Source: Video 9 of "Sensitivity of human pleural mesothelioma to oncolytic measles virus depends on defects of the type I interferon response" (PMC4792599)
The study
The authors expose human malignant pleural mesothelioma cell lines, established from patients' pleural effusions, and some healthy primary human cells to the attenuated Schwarz vaccine strain of measles virus, and compare infection, viral replication and cell survival.

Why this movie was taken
It is one of a set of time-lapse films of individual cultures given the virus. The cells are probably the tumour line Meso163 (not labelled in the frames). They were seeded the day before and exposed for 2 h, at a multiplicity of infection of 1, to virus encoding eGFP. Grey is the transmitted-light image of all cells; green is eGFP made from the virus, so it reports viral gene expression. Single panel, 10x objective, no scale bar. The printed clock runs from 00:00 to 004:16:30 (apparently days:hours:minutes), about 30 min per frame. Whether zero is exactly the start of infection is not stated.

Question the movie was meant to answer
Does the virus replicate in these cells, with what time course, and what happens to the shape, contacts and survival of the cells?

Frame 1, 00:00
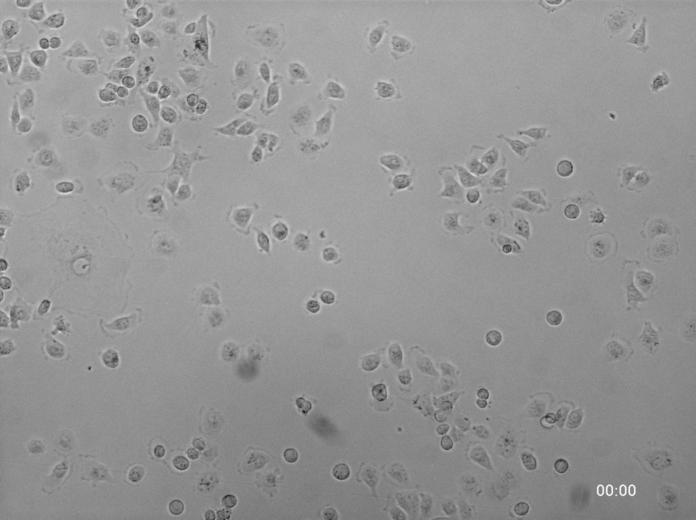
These are mesothelioma cells, probably the line Meso163, growing as a tumour culture and newly exposed to a vaccine-strain measles virus. From other work, this strain enters mainly through CD46, a complement regulator often abundant on tumour cells: the viral H protein binds it, and F fuses the viral envelope with the plasma membrane. The viral polymerase then copies the negative-strand RNA genome in the cytoplasm, making eGFP along with viral proteins. H and F reaching the surface can fuse an infected cell with its neighbours into a syncytium, so spread should depend on cell contact as well as released virus. Type I interferon can restrain this, and many tumour cells respond to it poorly. The film tests how far replication gets and whether the cells survive it.

For now no eGFP is detectable, so any virus inside has not yet made enough reporter to see; this does not show that the cells are uninfected. The cells are mostly separate, in loose islands with bare substrate between. Many are spread, with thin lamellae, while others are round: probably still attaching, dividing or dying. One very broad, flat cell is already present before any reporter signal, so it is probably a pre-existing giant cell rather than a virus-induced syncytium.

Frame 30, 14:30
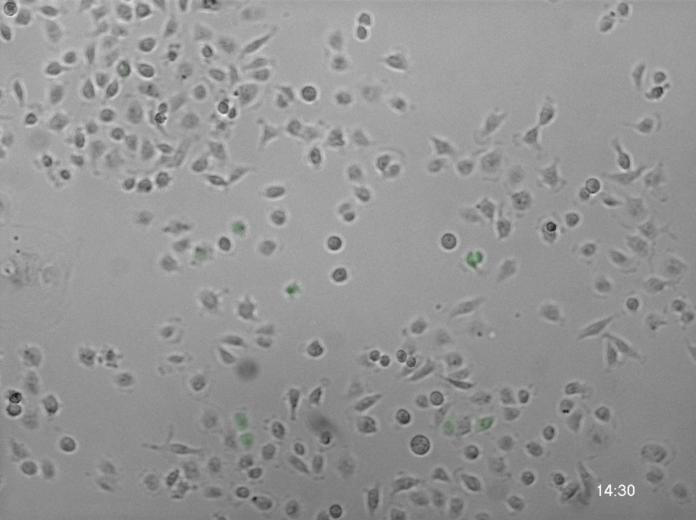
A few cells have now crossed from silent infection to visible viral gene expression. eGFP first appears at 10:30 in one cell, in a second by 11:00, and by 14:30 it is faint in several. This lag probably covers entry, first transcription of the incoming genomes, replication that supplies more templates, and eGFP folding. The positive cells are scattered and of ordinary size, which fits separate entry events better than spread from one source.

Early infection does not stop the cell cycle: both of the first positive cells round up and divide, one from about 12:00 and the other, after a mitotic plate shows, by 14:00. Each leaves two positive daughters, so side-by-side pairs can come from one infected cell, and division shares the virus without any spread between cells. At this multiplicity more cells probably took up virus, but they may be below detection or restricting it.

The culture as a whole still behaves as healthy tumour cells: they crawl, and the field grows more crowded, with cell cover rising from about a quarter to about two fifths. No new syncytium is evident, so little fusion has probably occurred yet. The giant cell persists without detectable eGFP, supporting a pre-existing origin.

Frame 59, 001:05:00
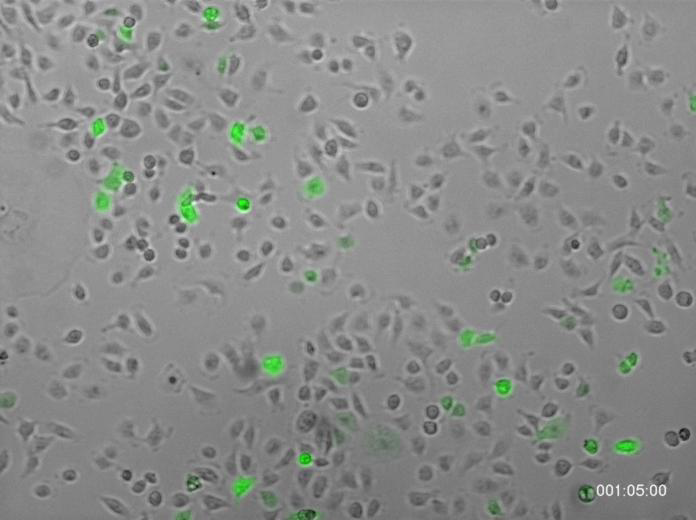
Viral gene expression has taken hold in a growing minority of the culture. Between 14:30 and 29 h, eGFP-positive cells rise from several to a few dozen, and many become much brighter. Cells that lit up early keep brightening over hours, as expected if replicated genomes supply more templates while stable eGFP accumulates. New positives turn on across separate islands rather than spreading outward from the first ones, so most are probably slower primary infections; some later ones could come from a second round, which the film cannot separate. Their unequal brightness probably reflects different start times, genome doses and innate restriction.

Fusion is still limited at most. Some positive cells touch or form broader patches, and one large, flat cell in the lower island is diffusely positive, either an infected large cell or an early syncytium. The original giant cell remains negative. Some positive cells are compact and round, but others stay spread, and the mostly negative population keeps crowding in, without widespread death.

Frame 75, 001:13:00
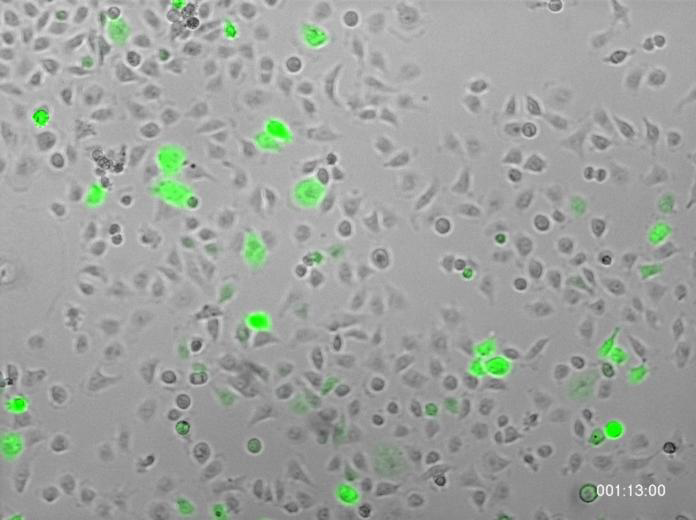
Infected cells are now mostly deepening their infection, with slower recruitment of new ones. From 29 to 37 h, many established positives brighten and several become broader than their uninfected-looking neighbours, probably through continued genome replication and eGFP accumulation. The enlargement could be flattening or early fusion with one or two neighbours; glare also exaggerates the brightest cells. Faint new positives still appear, mainly in the lower and central islands.

The first infected cell loses volume control. A small, dim, round positive near the lower right edge swells around a pale vacuole until 34 h, shrinks to about two thirds of that width within 30 min, then opens a vacuole again by 37 h. A vacuole that empties or bursts could do this while the cell keeps its eGFP.

Contact alone does not bring rapid, complete fusion. Three positives right of centre appear to crawl together into a cluster, and two in the upper-left island meet but remain distinguishable hours later. Surface H and F may still be limiting, or their fusion slow. The diffusely positive large cell stays dim, and the original giant cell remains negative.

Beside the upper-left positives, round cells without detectable eGFP turn granular and blebbed late in the interval, suggesting local death; early infection, bystander effects or ordinary turnover could explain it.

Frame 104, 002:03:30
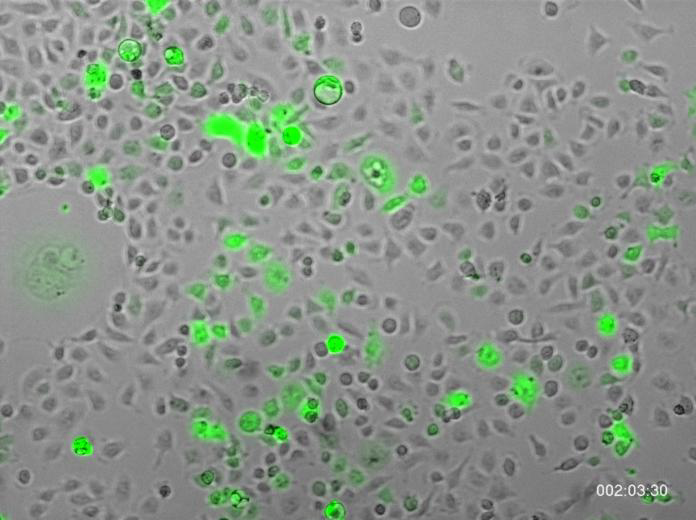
Infection is now probably entering a second round, with new infections arising near established ones. From 37 to 51.5 h, dim new positives multiply, fastest after about 46 h, most clearly around the older bright cells in the central and lower islands. Progeny virus passed by contact or released nearby would give this pattern, but late primary infections and division of infected cells could contribute.

Fusion still lags behind spread: the upper-left pair separates, meets again and stays distinguishable, and the three clustered positives right of centre crawl apart, so they had not fused. Another large positive develops vacuole-like spaces, and several long-infected cells round up. One swells into a sharply rimmed sphere that keeps its eGFP, suggesting cytopathic stress with the membrane still largely intact.

What is probably the original giant cell now shows dim, diffuse eGFP. Late infection diluted through its large volume is likely; no fusion with a neighbour is seen. Most cells remain spread, and the culture is still crowding.

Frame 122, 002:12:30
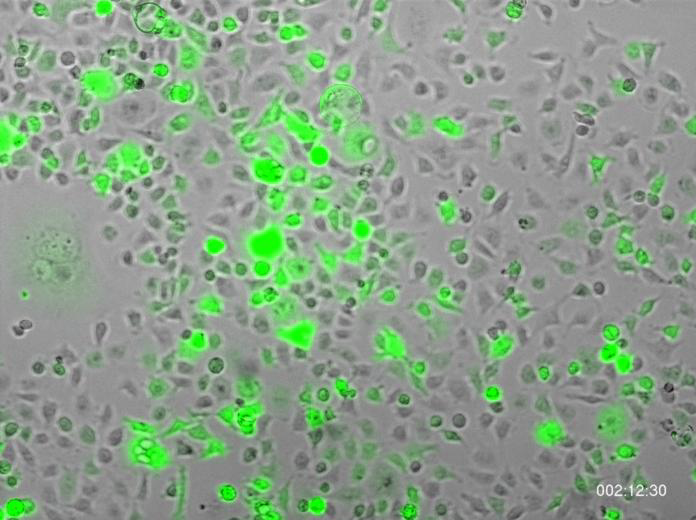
The second round of infection now reaches every part of the culture. Between 51.5 and 60.5 h, eGFP-positive cells multiply in every island, including the sparser right side, and the share of cell-covered area with at least faint eGFP rises from about a quarter to about half. The crowd around the older bright cells becomes densest, which fits local transfer. The scattered positives on the right probably reflect released virus or migrating infected cells, though slow primary infections and division remain possible.

Some heavily infected cells are now losing volume control. The rimmed sphere that had kept its eGFP widens by about half and pales to a shell over about 9 h, and an upper-left sphere pales similarly. The first sphere's summed eGFP does not fall as it swells, so the paling is mostly dilution and thinning. Its membrane is probably still holding, which is short of lysis.

Rounding is not always terminal. The vacuolated cell next to the sphere rounds around one huge vacuole by 55.5 h and flattens again by 60.5 h, and a bright round cell in the lower centre develops a vacuole, then spreads. One of the brightest cells crawls well away from its upper cluster. Most touching positives still keep separate outlines, so extensive fusion remains absent.

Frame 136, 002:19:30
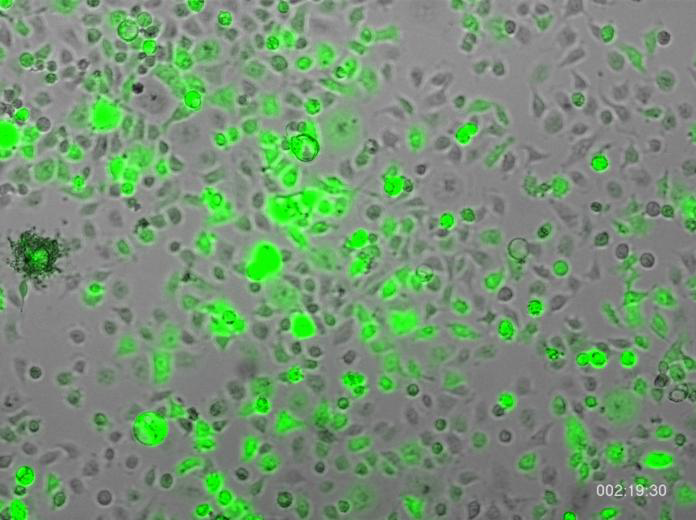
Infected cells now fail in visibly different ways while viral gene expression keeps spreading. The original giant cell, still flat and dimly positive at 64 h, rounds into a smooth, sharp-edged ball by 64.5 h and is a dark, blebbed mass with a brighter eGFP core by 65 h. Such abrupt contraction, with no matching burst of viral expression, suggests that the cytoskeleton pulled the cell in and concentrated its existing eGFP. Blebbing with retained reporter looks closer to apoptosis than to ballooning, though no death marker confirms this, and its large size may have made it fragile.

The vacuolated positive cell in the lower-left island instead rounds over a few hours into a taut sphere that keeps its eGFP, probably an earlier stage of swelling. The pale upper-central balloon reverses: by 67 h it is more than a third narrower than at 60.5 h. A vacuole that emptied or fluid pumped out could explain this, so paling had not meant an empty ghost; a bright cell pressed against it hides how much eGFP it still holds.

A bright round cell meets the large bright central cell by about 63 h, and they remain joined as one rounded, lobed body. Fusion is plausible, but saturation could hide a boundary. Elsewhere, positives still multiply, mostly as separate cells.

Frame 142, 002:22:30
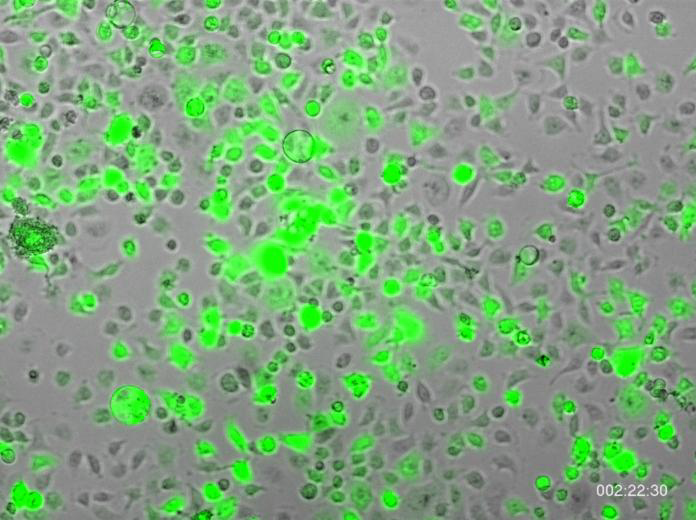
Infected cells continue to fail slowly rather than burst in synchrony, and viral gene expression still brightens across the islands. The taut sphere in the lower-left island widens over these 3 h while keeping most of its eGFP, now with paler patches. This supports swelling before the membrane fails, probably because the stressed cell can no longer control its ions and water. The upper-central sphere, compact after its contraction, widens again and pales to a smooth shell, as it did the first time. It is therefore probably a damaged cell whose membrane still holds, not one that has burst. The collapsed giant cell stays compact and blebbed and keeps its eGFP, without ballooning.

The apparent fusion at the large central cell now looks doubtful: by about 69 h a smaller positive cell, probably its partner, separates beside it, then flattens against it. A nearby positive cluster also breaks up, releasing a rounded, granular cell that may be dying. Contact is therefore still often reversible. In the lower right, a round positive slides over a broad, flat one at about 70 h, its rim still traceable, and they then look like one bright body; overlap explains this better than fusion.

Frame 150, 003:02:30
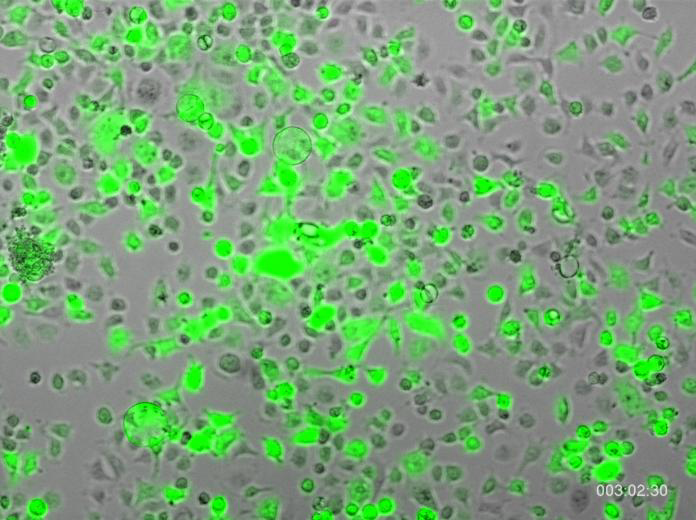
Swelling now overtakes more of the long-infected cells, each on its own schedule. In the upper-left island, a compact positive sphere widens over about 4 h and its eGFP becomes paler and patchy, repeating the sequence seen elsewhere. The taut lower-left sphere opens a large pale compartment by about 73 h, then looks patchy again. A vacuole that shifts or collapses could explain this, with the outer membrane still holding much of the eGFP. The upper-central shell widens further, and the collapsed giant cell frays at its edge and begins to push out a small, smooth bubble.

Other heavily infected cells still control their shape: a bright, compact upper-left cell spreads into a broad, dimmer one, probably because its cytoplasm has thinned rather than leaked.

The broad lower-right body resolves into two separate positives by about 73.5 h, as overlap predicts. The large central cell parts into two touching bodies at 72 h, then looks like one broad body again. A compact cell lying over a flat one would give this; fusion remains possible, but saturation hides any boundary. Above it, a positive cluster develops vacuole-like spaces and stretches out.

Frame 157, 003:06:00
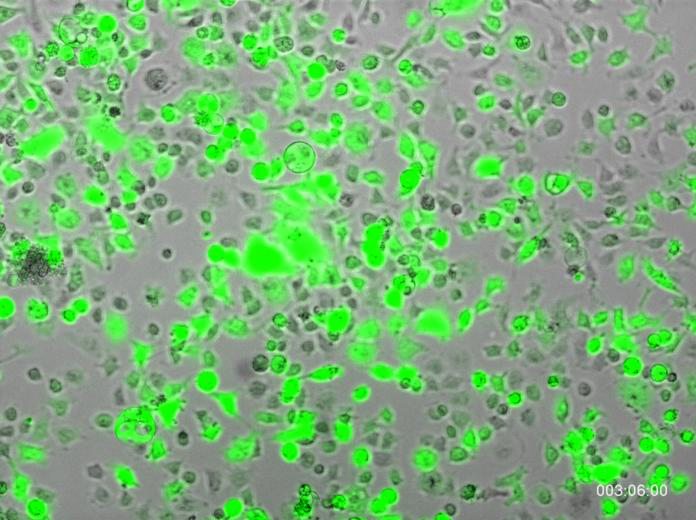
Damaged cells again lose volume abruptly while still holding eGFP. Between 75:00 and 75:30 the lower-left sphere shrinks sharply and brightens, then by 78 h is lobed and holds several pale vacuoles. The upper-central shell narrows by about a third between 75:30 and 76:00, its second contraction, and its interior looks brighter. Expelled fluid or collapsed vacuoles could concentrate the remaining reporter. The upper-left sphere keeps paling, leaving a dim shell beside granular positive cells.

The collapsed giant cell finally loses its contents. A smooth bubble containing eGFP swells from its edge until 76:00; by 76:30 the bubble is gone and most of the eGFP with it, leaving dark fragments. A membrane bleb that burst fits this well, so its membrane failed about 11 h after an apoptosis-like collapse.

The vacuolated positive cluster retracts against the large central cell by 76 h, and its vacuole disappears. By 77 h the two bodies lie side by side at clearly unequal brightness. Freely diffusing eGFP should even out after full fusion, so these are probably still separate cells.

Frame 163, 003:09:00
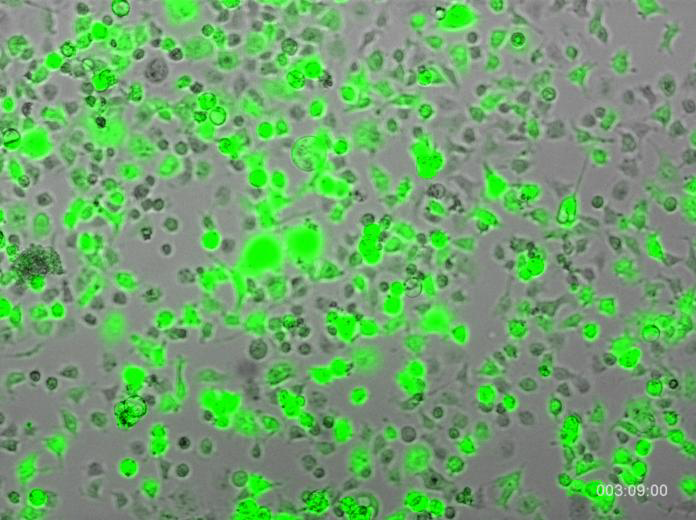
Infected cells are increasingly losing their spread shape, and a swollen cell can collapse rather than burst outward. Between 78:00 and 78:30 the vacuolated lower-left sphere shrinks to a lobed, blebbed body. It then stays dark and granular with a clear bubble on its side, while bright eGFP patches persist. Collapsed vacuoles or loss of fluid probably drove the sudden shrinkage, and the bubble may be membrane lifted off the cortex. On the right, a thin-walled bubble with almost no eGFP also gives way, between 80 and 81 h, leaving a dark knot. The upper-central shell instead widens again, and its rim thins by 81 h, probably as its membrane stretches.

The dimmer partner of the large central cell retracts into a compact, almost equally bright body by about 79 h. Its earlier dimness may therefore have been partly thinness, so unequal brightness was weak evidence against fusion; a visible cleft still favours two cells.

Other positives gather into lobed clumps, notably in the lower centre, through adhesion or perhaps local fusion. One vacuolated cell on the right elongates with a long thin process, so vacuolation does not immediately abolish shape control.

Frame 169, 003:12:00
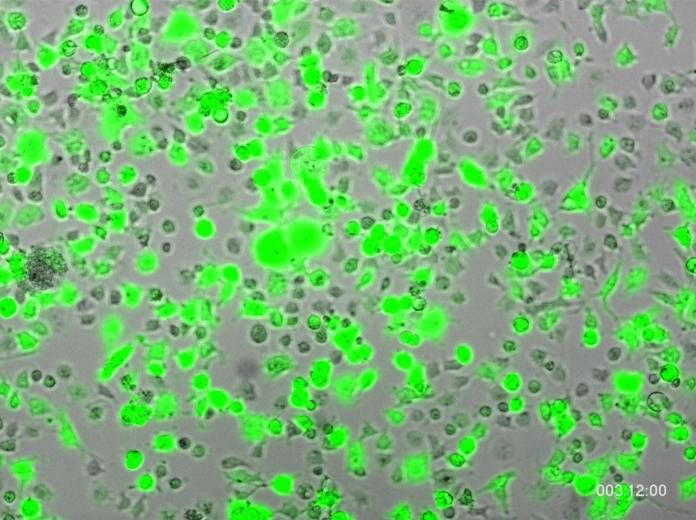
Infected cells keep cycling between swelling and contraction, so a single collapse is not the end of a damaged cell. The lower-left cell keeps its clear bubble past 81:30, becomes a lumpy, many-chambered body by 83:30, then shrinks abruptly by 84:00 into a bright, compact mass. Much of its eGFP is still inside, so the vacuoles probably collapsed or expelled fluid without complete leakage. The upper-central shell stays wide and faint, with granules inside, so it has lost contrast without falling apart.

Another death looks like contraction: a large, grainy upper-left cell without obvious eGFP, still whole at 82:00, breaks into dark fragments by 82:30. Bystander death, restricted infection or earlier reporter loss could explain it. Nearby, a positive sphere becomes a blebbed cluster.

The two large central bodies round up and press together by 83:30, but a cleft persists at 84:00, so adhesion remains as plausible as fusion. A smaller positive attached below them retracts and separates, again showing that contact need not lead to fusion. Many positives elsewhere are compact, but spread cells persist.

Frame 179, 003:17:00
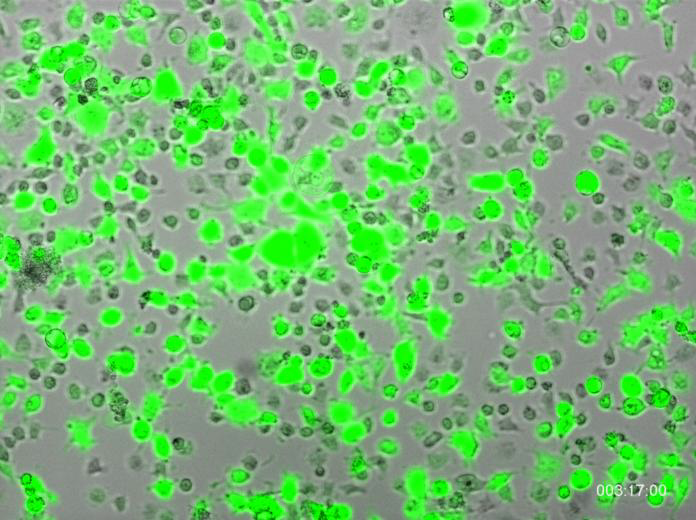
Infected cells keep losing shape control, and the damaged lower-left cell finally dies. Its compact mass breaks into granular clumps from about 85:00, and by 86:30 most of its eGFP is gone, leaving dark fragments. Its membrane has probably failed, about 11 h after its first sudden shrinkage, so swelling and contraction had only delayed death. The vacuolated cell on the right, which had extended a long process, retracts it and rounds up by 87 h, and its vacuole disappears by 89 h, leaving a taut, bright sphere. That suggests loss of adhesion and a vacuole that emptied or collapsed. A thin-walled bubble also appears beside a positive cell at the left by 87:30, probably membrane lifting off the cortex.

The upper-central shell stays wide, with faint eGFP inside, so it still holds together. The two large central bodies stay pressed together, but their cleft survives all 5 h, which favours adhesion over fusion. Several positives to their right now form one broad body; fusion is possible there, but flattening and crowding could look the same.

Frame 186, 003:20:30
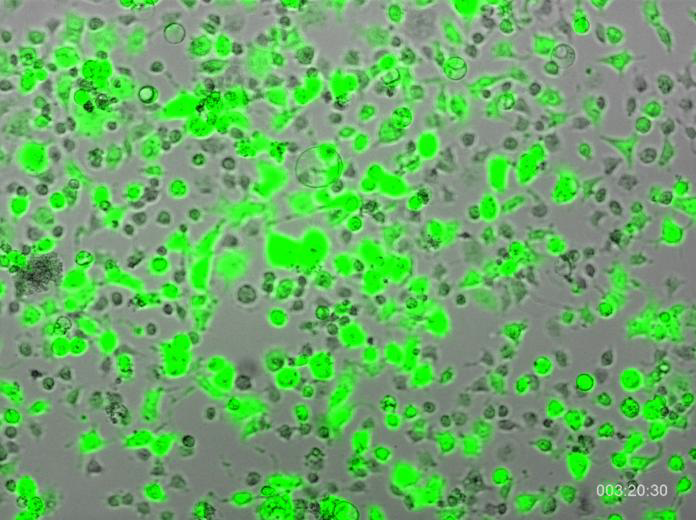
Damaged cells still swing between swelling and abrupt volume loss, while other infected cells can still move. In the upper-left island, a pale shell shrinks by about a quarter in width between 90 and 90.5 h into a dark-rimmed sphere that keeps eGFP around a pale vacuole. Beside the positives at the left, the thin-walled bubble stays inflated until 92 h, then crumples into a granular knot by 92.5 h. This speed suggests that a weakened membrane or vacuole gave way and lost fluid. The upper-central shell instead clears into a wide, smooth balloon.

The taut sphere on the right puts out a clear bubble at 89.5–90 h and takes it back by 91 h. By 92 h it has attached and begun to spread, still with small vacuoles, so rounding and vacuolation were not terminal for this cell.

Left of centre, two positive cells stretch and line up end to end beside a dimmer, broad one, so their cytoskeletons still work despite heavy viral expression.

The cleft between the two large central bodies is plain at 91 h but not visible at 92–92.5 h, when eGFP spans it within one notched outline. That revives fusion as a possibility, although saturation or tighter contact could hide a boundary.

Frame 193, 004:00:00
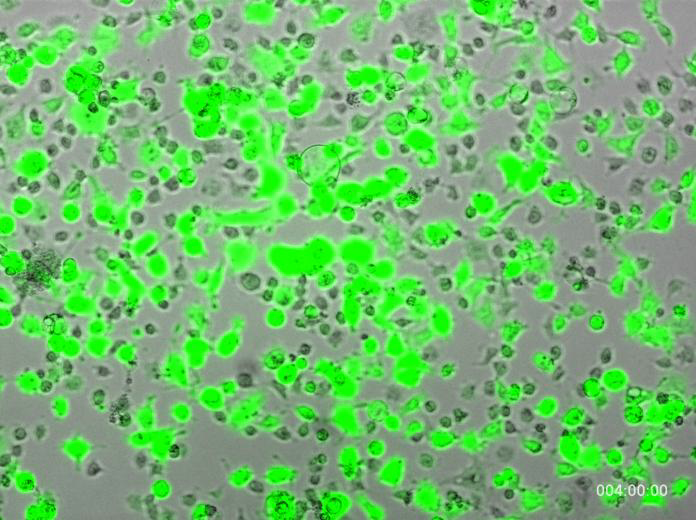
Infected cells are still remodelling and crawling after days of viral expression, so contact remains a poor sign of fusion. In the left-centre region, a broad positive body at 92.5 h splits by 94 h into rounded and stretched cells that move apart. Those cells had only been pressed together. The two cells lined up end to end near them shorten and separate by 93.5 h, while their dimmer, broad neighbour stays flat.

Elsewhere, adhesion tightens. Two positives right of centre stay separate until 94 h, then meet by 95 h in one irregular body. The large central pair shows its cleft again at 93–93.5 h, but from 94.5 h eGFP fills the junction, and by 96 h the pair has one elongated, shallowly notched outline. This strengthens the case for local fusion slightly, though saturation still limits what can be seen.

One damaged cell fails outright. The dark-rimmed sphere in the upper-left island holds its eGFP until 92.5 h and loses almost all of it within 30 min, leaving a grey ghost that keeps its outline. Such sudden loss of a soluble protein points to membrane rupture, unlike the slow paling of swelling cells. The upper-central balloon persists, so clearing of its interior did not mean immediate disintegration.

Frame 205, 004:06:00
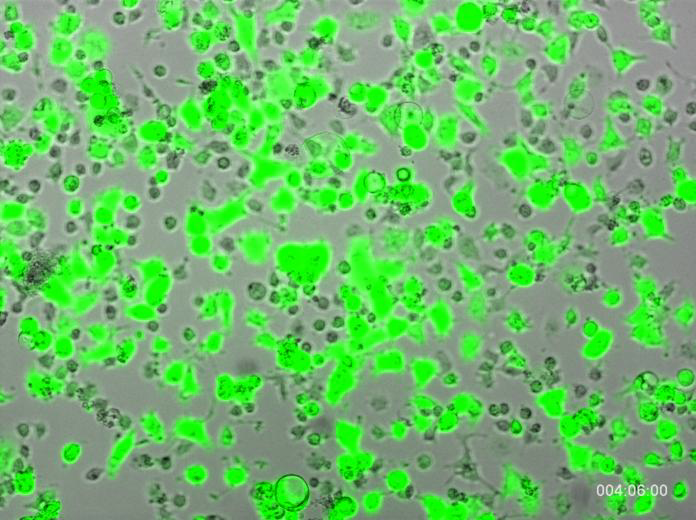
Infected cells are losing their spread form and pulling into compact or blebbed bodies, though some still flatten. The large central pair shortens from an elongated shape into a heart-shaped body by 99–102 h. No gap in eGFP has reopened between its halves since 94.5 h, which makes local fusion more plausible than the earlier cleft suggested, but tight contact under near-saturated eGFP could still hide a boundary. Its right-hand neighbour instead spreads and dims, probably by thinning, without visibly joining it.

Death continues by the same routes. Above the pair, positives become granular and blebbed by 99 h, with a clear bubble beside them by 100 h. A bright, rounded cell against the upper-central balloon loses its eGFP between 98 and 99 h, leaving dark granules, probably through membrane failure. At the bottom, a vacuolated positive cell inflates into a taut sphere by 101–102 h. The balloon itself fades and loses its round outline by 102 h, through partial loss of fluid or pressure from neighbours.

Many small, dark cells still lack strong eGFP; they may be dead, restricting infection or never infected.

